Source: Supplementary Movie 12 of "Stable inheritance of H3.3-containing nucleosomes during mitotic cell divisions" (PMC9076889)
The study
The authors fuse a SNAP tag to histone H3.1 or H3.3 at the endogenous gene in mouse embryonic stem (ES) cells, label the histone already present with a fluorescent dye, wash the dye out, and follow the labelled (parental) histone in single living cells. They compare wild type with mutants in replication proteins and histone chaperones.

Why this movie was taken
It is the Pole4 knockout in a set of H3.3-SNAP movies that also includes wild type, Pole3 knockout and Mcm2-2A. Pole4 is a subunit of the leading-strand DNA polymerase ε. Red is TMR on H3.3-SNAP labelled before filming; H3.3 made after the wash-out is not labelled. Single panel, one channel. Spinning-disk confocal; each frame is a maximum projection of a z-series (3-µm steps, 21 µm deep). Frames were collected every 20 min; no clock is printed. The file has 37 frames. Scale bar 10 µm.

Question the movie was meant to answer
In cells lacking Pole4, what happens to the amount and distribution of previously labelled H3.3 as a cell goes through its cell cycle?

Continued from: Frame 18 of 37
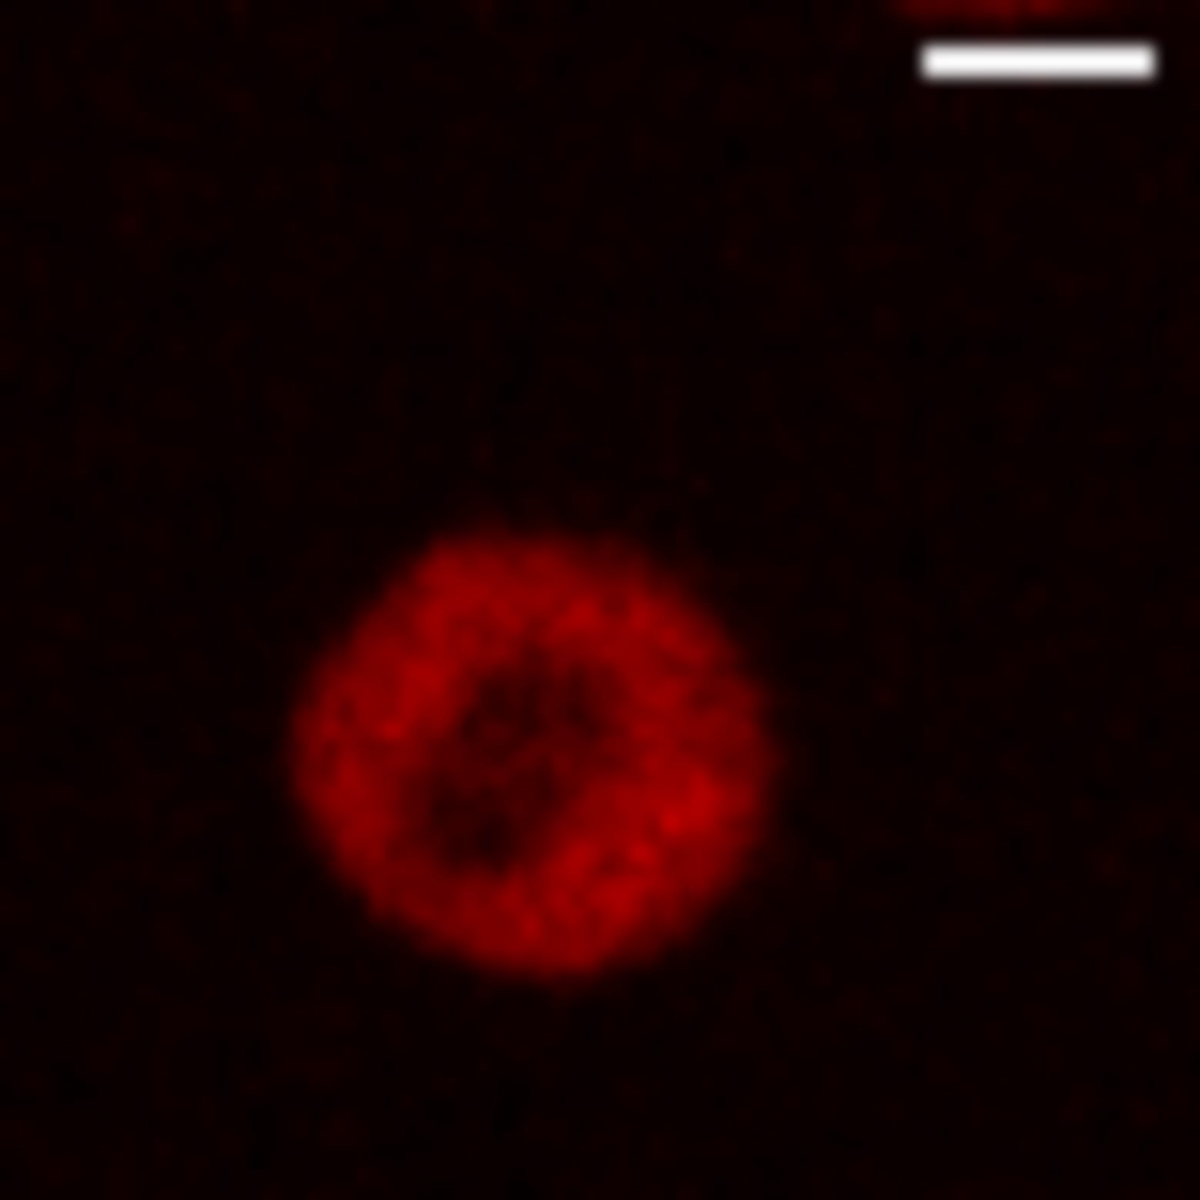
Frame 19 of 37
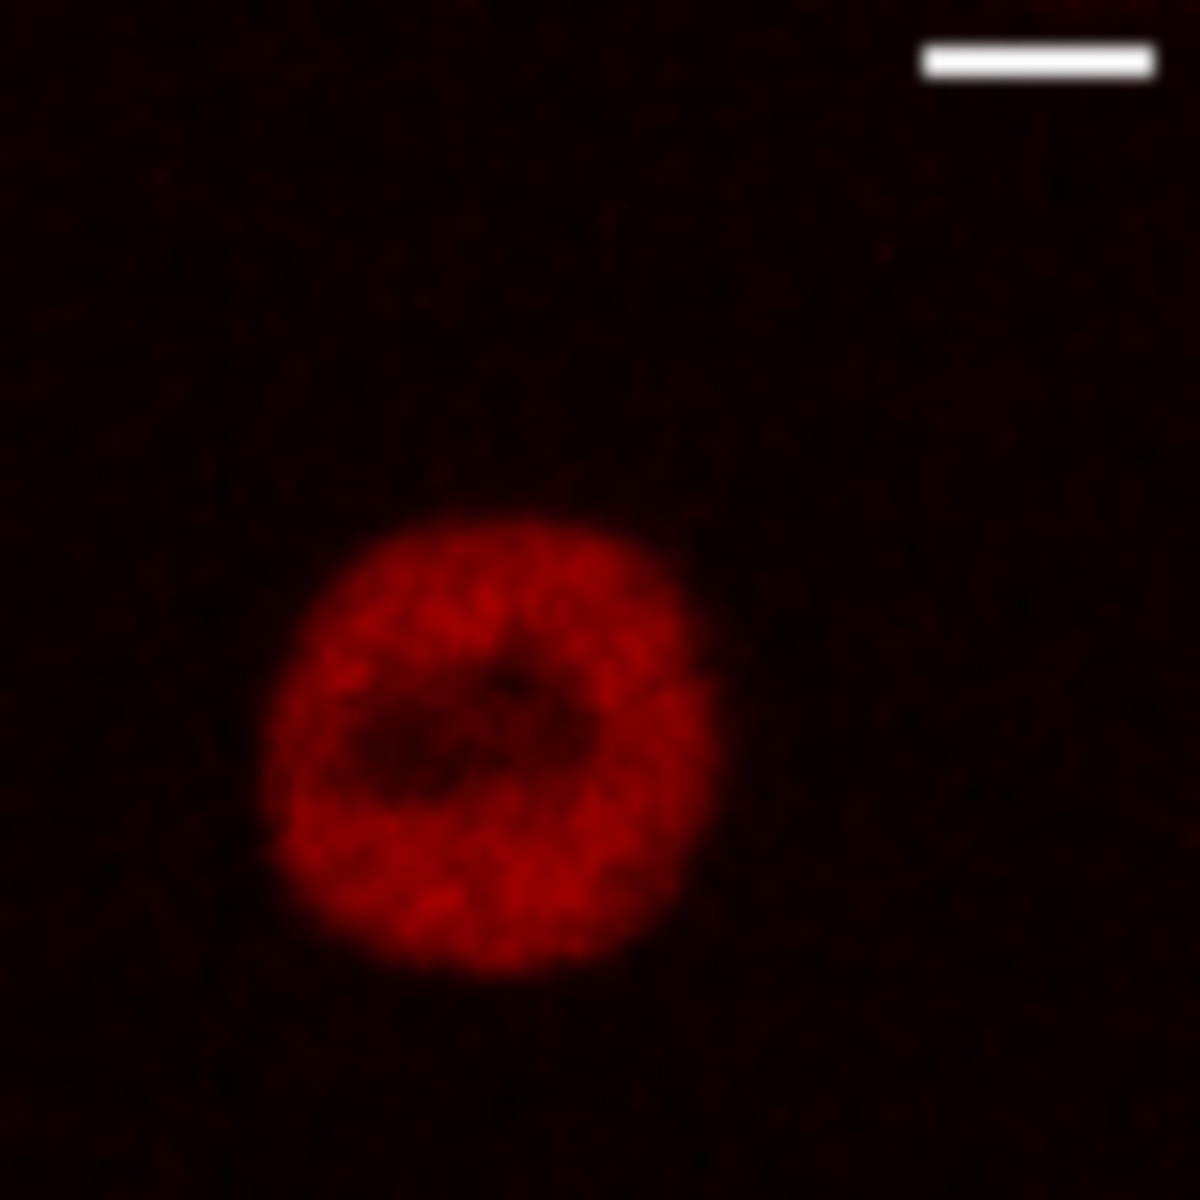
The nucleus is turning again after its 20-minute pause: the long axis of the nucleolar region swings by roughly 45° in the same backward direction, so it now lies close to the tilt it had at the start of filming. The nucleus has thus rocked one way and returned rather than spinning round, which fits a force that changes sign, probably a shifting balance of motor pulls on the nuclear envelope, though rotation of the whole cell still fits. The label-poor centre stays one broad region with lobes at its ends, consistent with nucleoli lying close together, but chromatin above and below them still blurs their borders.

The nucleus is rounder, about 20 µm across, and has moved another 2 µm or so. The neighbour's nucleus has left the field, so its movement can no longer be compared.

Six hours into filming, parental H3.3 remains spread through the chromatin without clear loss. The fine mottle and persistent nucleolar region show no sign of chromosome condensation, so the cell is still in interphase and division of the old histone between daughters has not begun.

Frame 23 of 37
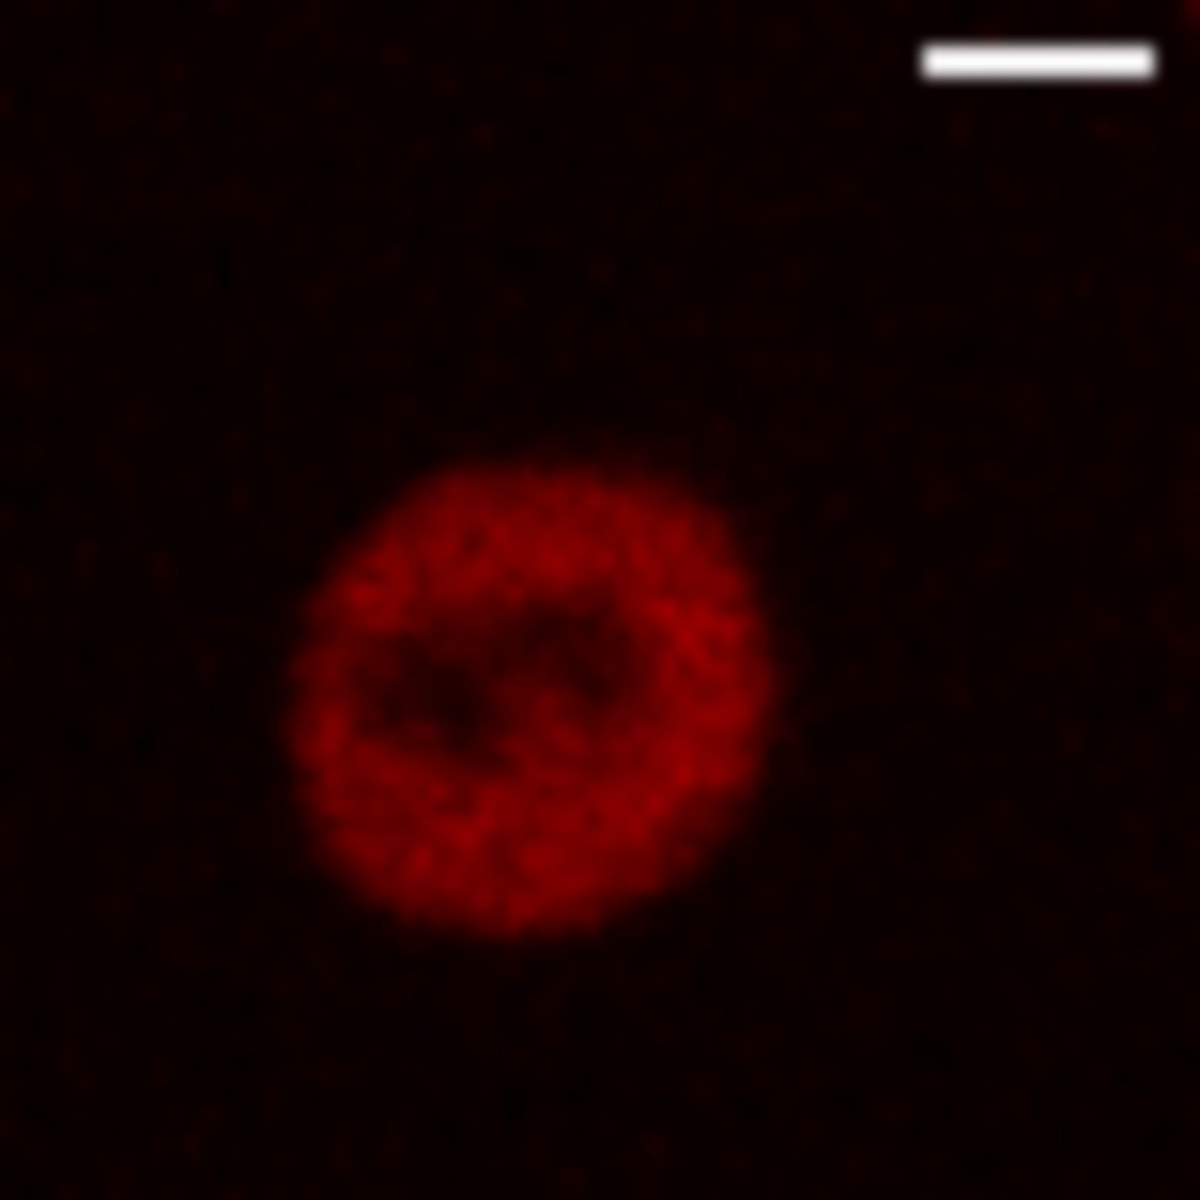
The nucleus has largely stopped turning. Over these 80 minutes the nucleolar axis only rocks back and forth, by perhaps 20°, with no net swing, so whatever drove the earlier rotation is now weak or balanced. The label-poor centre again resolves into two lobes with chromatin between them. This makes my earlier suggestion that the nucleoli were coming together less likely than a changing tilt or overlap. Opposing corners form on the nucleus midway and then relax, another passing deformation.

The nucleus is now about 21 µm across, continuing the slow widening from 18 µm, as growth or flattening would produce. Mean label brightness drops by about 10% while the nuclear area rises by a similar fraction, and the label summed over the nucleus falls by only about 3%. Retained H3.3 spread through a wider nucleus therefore explains most of the dimming without any being evicted; bleaching could add to it. Most of the sideways shift, about 2 µm, comes in the last 20 minutes, as the neighbour slips off the same way, so colony or stage movement probably contributes. Still no chromosomes have condensed, and nothing here tells S phase from G2.

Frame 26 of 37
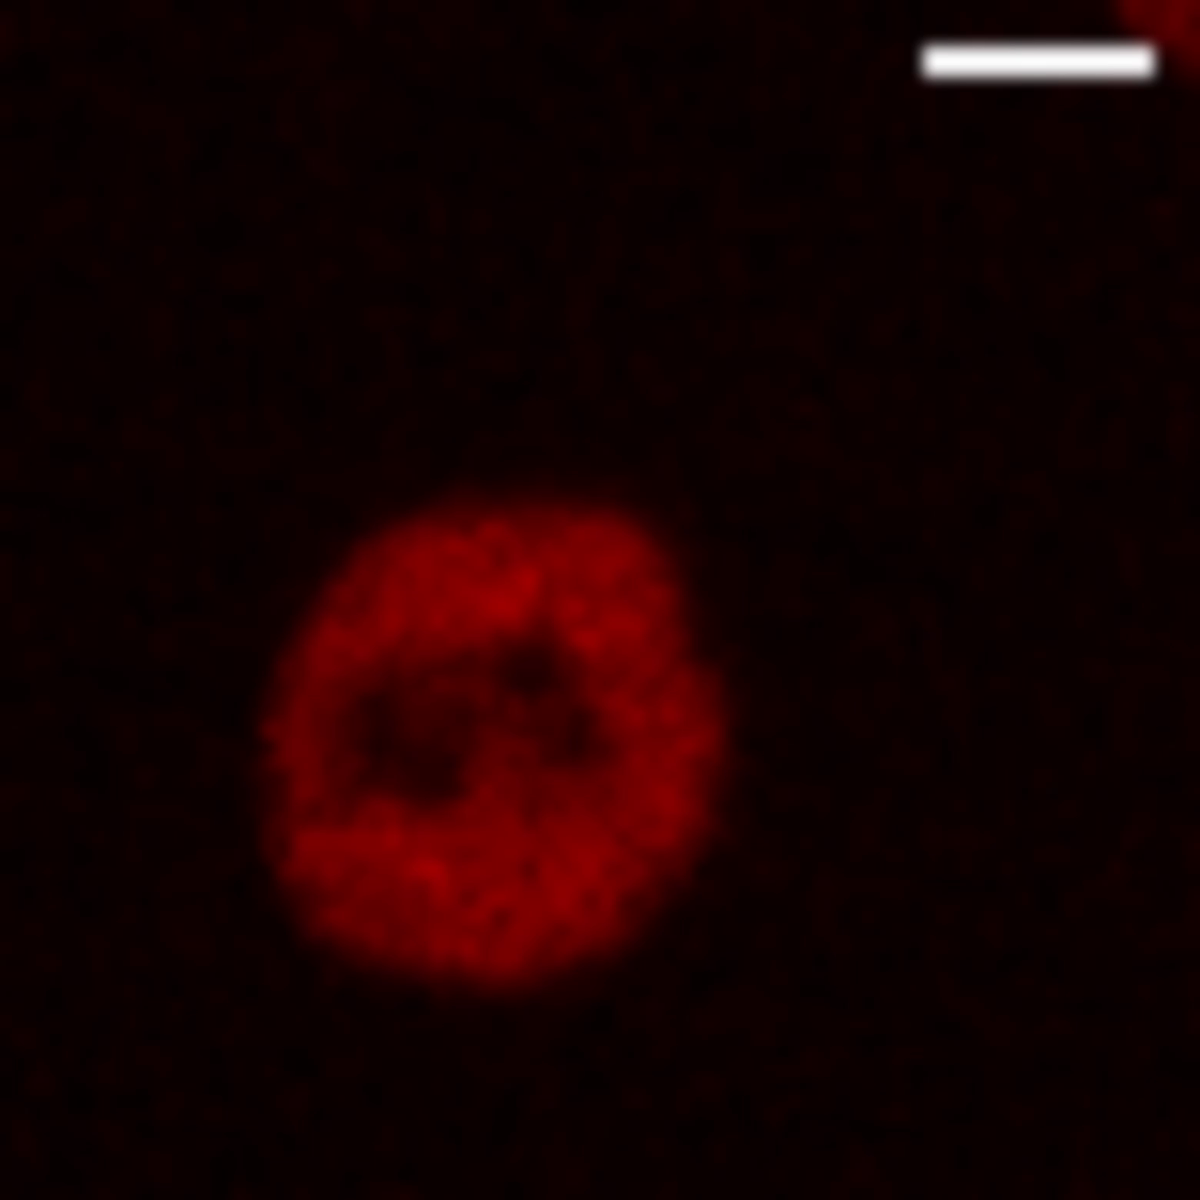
The cell is still in interphase 8 h 20 min into filming and keeps its parental H3.3 in chromatin. The label remains finely mottled with no clear loss, the sum over the nucleus falling by only 2–3%, and the nucleus holds at about 21 µm across, with passing changes of outline as corners form and one flank flattens. The nucleolar region persists with little net turning. One lobe now looks divided by chromatin, which could be nucleolar rearrangement or a slight tilt, not the nucleolar breakdown of prophase.

The striking change is outside this cell. A labelled neighbour reaches far into the field within 20 minutes, then lies about 15 µm away along its edge and is almost gone by the end, if these views show the same cell or cell pair. This cell shifts only 1–2 µm per step, so shared colony or stage movement cannot explain most of that travel; the neighbour probably crawled or was carried. Whether contact with its unlabelled cytoplasm flattened this nucleus cannot be told.

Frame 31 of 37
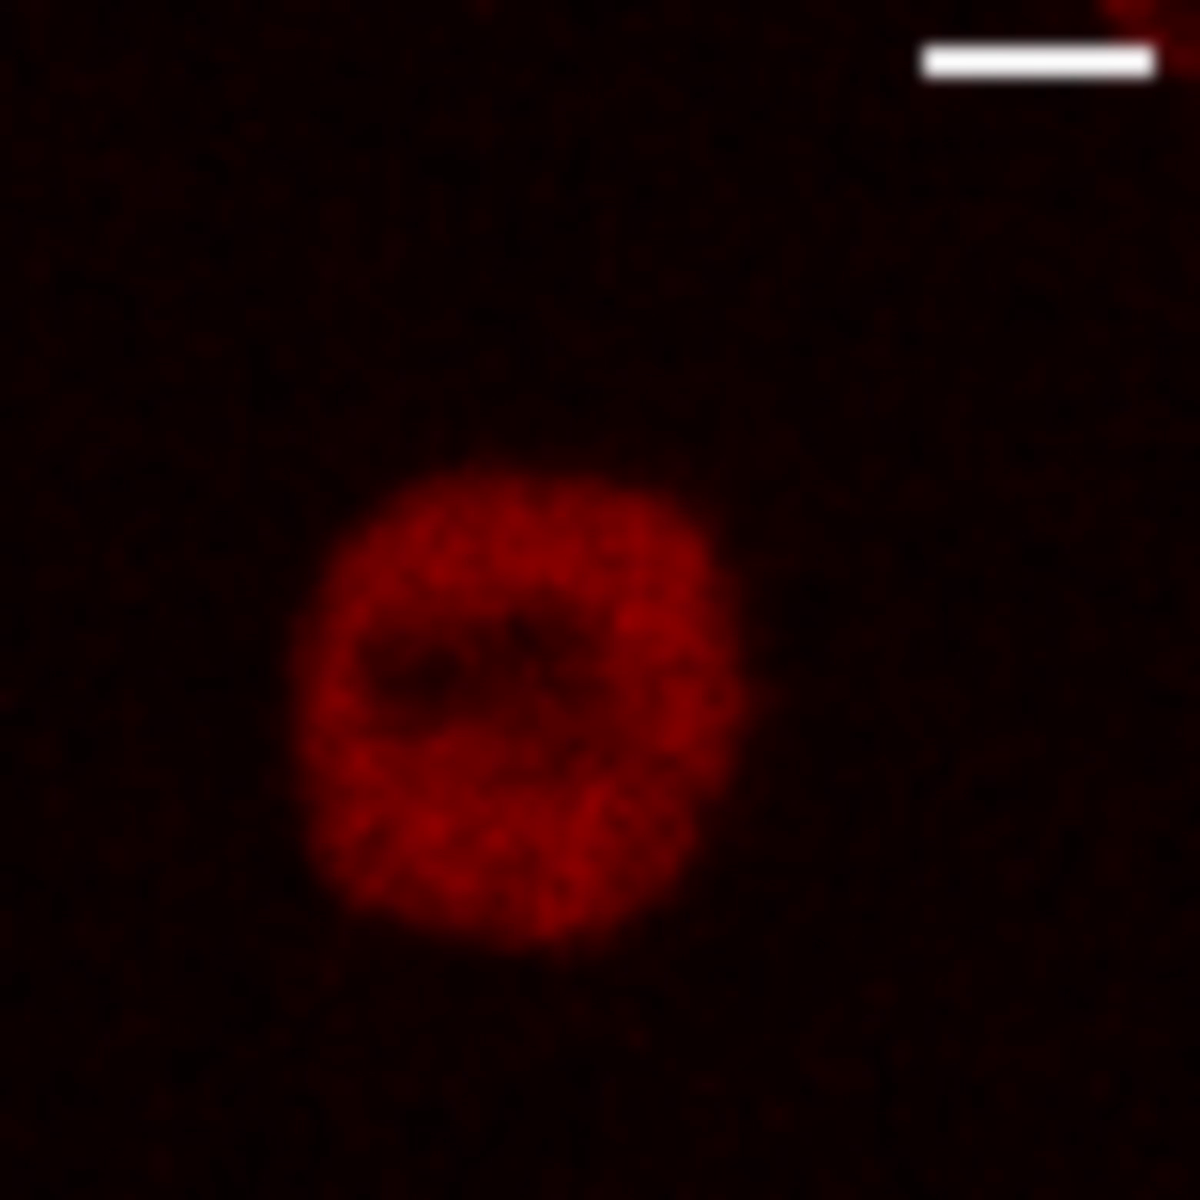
Ten hours into filming, the cell remains in interphase and keeps most of its parental H3.3 in chromatin. Mean label in the nucleus has fallen by about 30% since the start, but the nucleus now covers about a third more area, and the label summed over it is down only about 12%, some 5% of that in these 100 minutes. Most of the dimming is thus old H3.3 spread through a wider nucleus; slow turnover, bleaching and the limits of a maximum projection could account for the remainder.

Mouse ES cells in other work cycle in about 11–14 hours, with S, G2 and mitosis together much longer than G1 (PMC6541595). Such a long unbroken interphase makes it likely that forks have copied much of this chromatin during filming, unless the knockout cell is slowed or arrested. If so, old H3.3 is largely put back onto DNA, or kept, without Pole4.

The nucleus widens slightly to about 21 µm at 9 h 20 min and then stops growing. A corner forms on one side and softens, and the nucleolar axis steepens slowly, then swings back 20–25° in the last 20 minutes, so the turning force is again uneven. One nucleolar lobe now stands out less, probably through tilt, and without distinct chromosomes there is no sign of prophase.

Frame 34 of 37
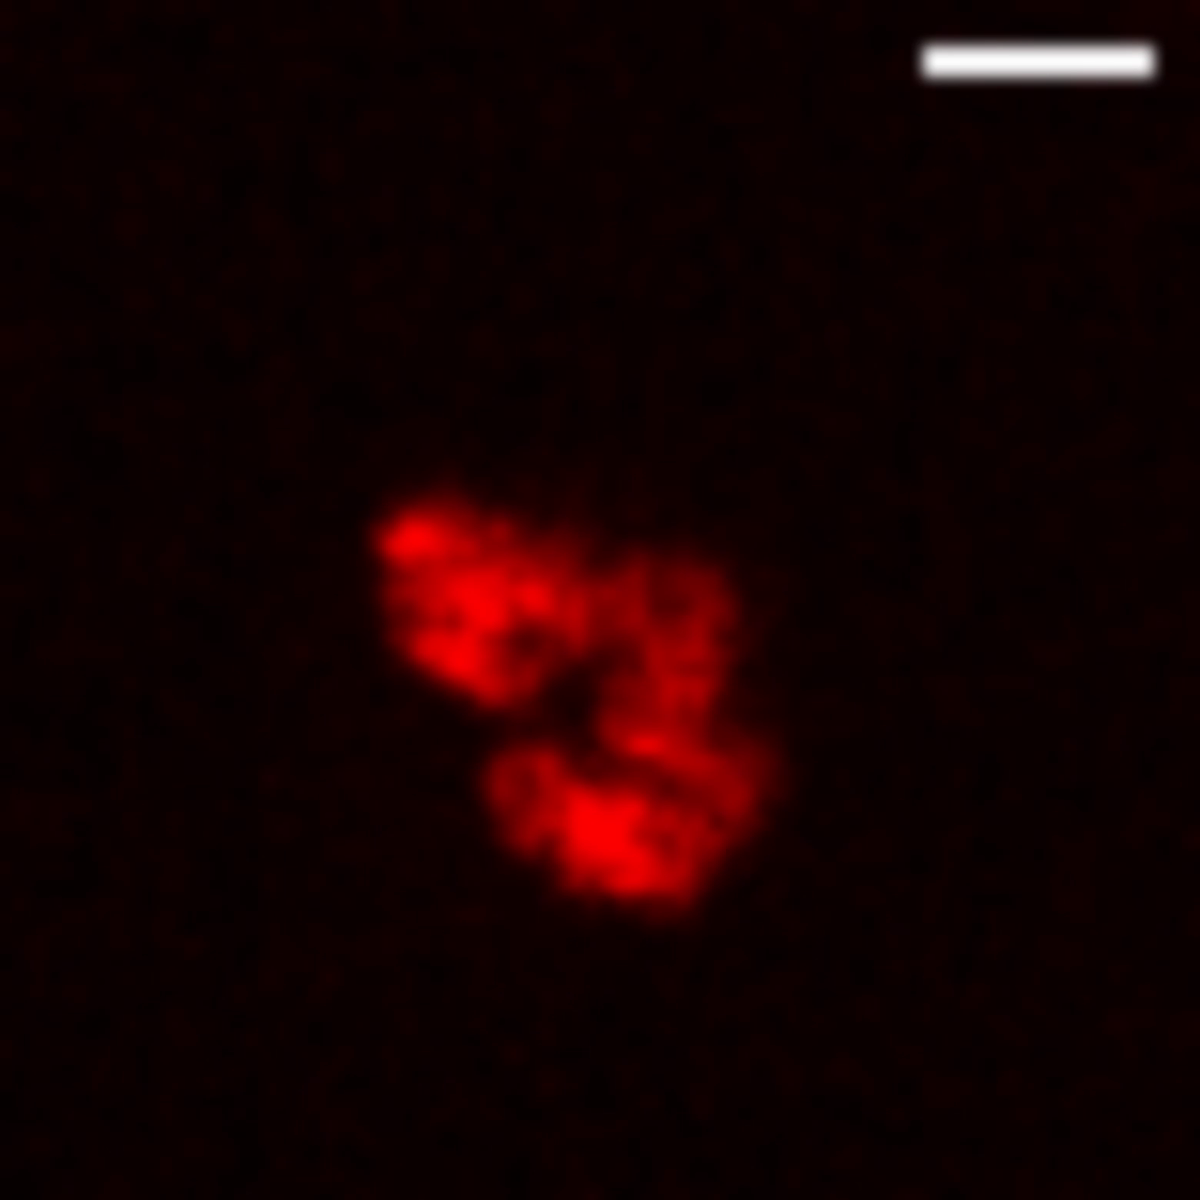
The cell has entered mitosis. Between 10 h 40 min and 11 h its chromatin condenses into clumped chromosomes, the nuclear outline and nucleolar regions vanish, and the chromosomes form a broken ring around a label-poor centre. This is most likely prometaphase, with an unlabelled spindle probably occupying the gap. The two brighter masses joined by an arc could also be early separation, though a tilted ring fits better. At 10 h 40 min the nucleus had already shrunk by about 12% in area, perhaps an early sign of prophase, but its nucleoli persisted.

Parental H3.3 brightens because compaction packs the same label into roughly half the area: the summed label is nearly the same before and after condensation, so none was added and none was shed. The surrounding cytoplasm stays dark even though the nuclear envelope has probably broken down, so little labelled H3.3 is free to escape; most is held in nucleosomes.

Mitotic entry makes the arrest I raised earlier unlikely and strengthens the case that this Pole4-null cell replicated its DNA while keeping much old H3.3.

